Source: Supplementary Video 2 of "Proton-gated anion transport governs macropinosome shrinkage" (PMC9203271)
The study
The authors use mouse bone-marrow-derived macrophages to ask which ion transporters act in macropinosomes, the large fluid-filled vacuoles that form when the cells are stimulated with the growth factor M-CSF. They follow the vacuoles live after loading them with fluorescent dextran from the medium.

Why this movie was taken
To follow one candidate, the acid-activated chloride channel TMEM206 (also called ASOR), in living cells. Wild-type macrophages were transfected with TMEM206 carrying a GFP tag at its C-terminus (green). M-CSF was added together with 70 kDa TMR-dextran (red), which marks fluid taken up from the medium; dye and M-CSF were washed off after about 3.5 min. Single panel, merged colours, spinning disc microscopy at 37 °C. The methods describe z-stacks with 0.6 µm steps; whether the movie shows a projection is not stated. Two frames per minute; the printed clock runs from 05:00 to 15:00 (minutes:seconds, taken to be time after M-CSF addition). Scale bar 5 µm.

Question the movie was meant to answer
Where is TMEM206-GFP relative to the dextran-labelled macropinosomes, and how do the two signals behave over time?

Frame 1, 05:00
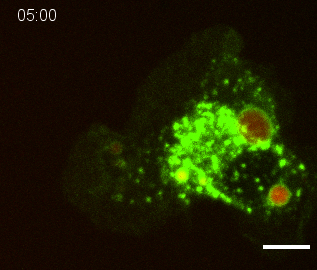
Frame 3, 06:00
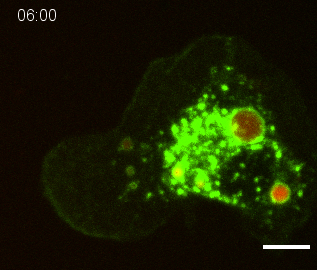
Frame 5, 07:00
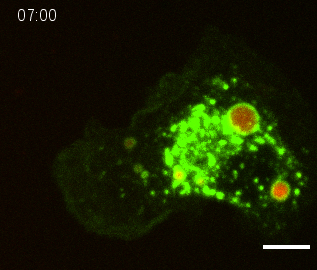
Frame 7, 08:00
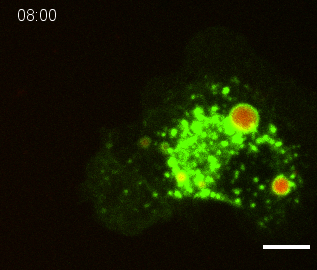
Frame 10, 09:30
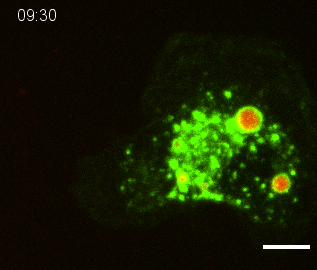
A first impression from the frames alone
TMEM206 rim of the smaller vacuole looks strongest after most of its shrinkage is over. Frames: from 05:00 to 07:00 the smaller vacuole loses most of the volume it visibly loses, behind a thin, weak TMEM206-GFP rim. From about 10:30, vesicles settle against it and the rim looks thicker and brighter by 13:00-15:00, while the lumen hardly changes. Inference: channel abundance and shrinkage rate are out of step in this vacuole. Channel density may not limit the rate, or channel may keep arriving after the ion gradient is spent, or shutdown may be set by luminal pH or Cl-. The small late surface loss seems too little to explain the rim by crowding alone, but docked vesicles could thicken it.

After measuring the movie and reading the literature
Channel rim brightens after most vacuole shrinkage
In 1 of 2 measurable fluid-filled vacuoles of one macrophage, the fluorescent chloride channel on the membrane was brightest after about 70% of the recorded volume loss, mainly because a similar amount of channel sat on less membrane; what limits the shrinking was not tested.

What cannot be tested comes first. The claim needs whole-surface GFP from raw stacks, many vacuoles, a bleaching control and luminal pH and chloride; this merged movie has none. The test I could run on late channel arrival came out against it.

A macropinosome loses salt and water and shrinks; TMEM206 is one route out for chloride. The first reader saw that the channel's rim on a small vacuole looks strongest when shrinkage is mostly over. I confirm this in 1 of 2 measurable vacuoles, in one cell. The radius falls from 0.93 to 0.82 µm in two minutes and to 0.77 µm by the end, so about 70% of the recorded volume loss is early. With docked-vesicle sectors removed, late rim density is 1.44 times early density. Neither blurring every frame heavily nor changing the colour-crosstalk correction removes this. The course is uneven: a step near 08:00, before the 10:30 docking, a dip at 12:00, and a second rise.

Density is not amount. Multiplied by surface area, the estimated amount is only 1.12-1.18 times higher late than early, and 13:00-15:00 equals 08:00-10:00 (ratio 0.99). A simulated shell that keeps its channel brightens by 1.3-1.5. Crowding is therefore the main explanation. It is not perfect: after 07:00 the rim-peak radius barely changes while the peak rises 26%. Scaling for the whole-cell decline would raise the amount change to 1.35, but that decline need not be bleaching. Focus can shift the peak by 5-10%.

Vesicles do touch the vacuole. One bright blob vanishes around 12:30 as the rest of the rim brightens and whole-ring green stays constant. This is one event. A tubule and another docked cluster are present, so fusion is inference.

The larger vacuole brightens during its fast shrinkage and then plateaus, with clipping. The two other movies have no channel label.

The idea that channel density may not limit rate is already in the paper: overexpression does not speed shrinkage, explained by pH and voltage feedback and falling gradients. Its Fig. 5a shows the lumen becoming less acidic again after about 10 minutes, which would favour channel closure (inference). One brightening vacuole adds no test of that mechanism.

What is left as new is small: Fig. 3c shows this vacuole without quantification, and the model assumes constant density for lack of data. The movie suggests density rises by retention on less membrane. That is a reason to measure raw stacks, not evidence for what limits shrinkage.

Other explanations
(1) Focus, shape and tracking scatter: a 0.32 µm defocus changes the simulated peak by 5-10%, and amount scatters by 7-12% between 08:00 and 12:00. Enough to account for most of the x1.14 amount change, not the x1.44 density change. About 22%. (2) Vesicle delivery hidden by bleaching: bleach-scaled amount x1.35, vesicles contact the rim. Against: bleaching was not measured separately; uncorrected amount is flat after 08:00. About 12%. (3) Docked vesicles alone: rejected as the whole cause since the rise stays with them masked (26% versus 31% in all sectors from 07:00); vesicles above or below focus remain possible. About 4%. (4) Dextran crosstalk or display gain: crosstalk tested and rejected; whole-cell green falls. About 2%. For the rate, falling gradients and pH/voltage feedback (paper) versus channel number limiting: not discriminated by this movie.

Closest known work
PMC9203271 (source, opened; nearest): same movie and vacuole, and the same conclusion that channel number does not set the rate above a threshold; what is left is only a rim density/amount time course in one vacuole. PMC9630563 (opened, passages): review stating that endosomes bearing ion channels fuse with macropinosomes before ion and water loss; no TMEM206 density course in the passages read. PMC2726762 (opened, passages): live M-CSF-stimulated RAW264 macrophages, successive arrival and loss of Rab21 and Lamp1 on macropinosomes; different proteins. PMC9876566 (opened, passages): PIP2 inhibits TMEM206/PAC, so activity need not follow amount; no macropinosome time course in the passages read. PMC8325962 (search opening only, not opened): recycling tubules on macropinosomes.

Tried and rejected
Sustained late arrival (amount x0.99 versus 08:00-10:00); early blur as the cause (heavy common blur keeps x1.45); crosstalk (0.15-0.30); display gain; docked vesicles as the whole effect (masked); repeat in the large vacuole (plateau, clipped); small left-side vacuoles (too faint, viewed only); first tracker in Video 1 (no tracks). Bleaching could only be approximated from whole-cell green. Fusion at about 12:30 not provable at 30 s per frame. Dim centre/rim ratios 0.08-0.21 fit a single section better than my simulated projection, but the format is unstated.

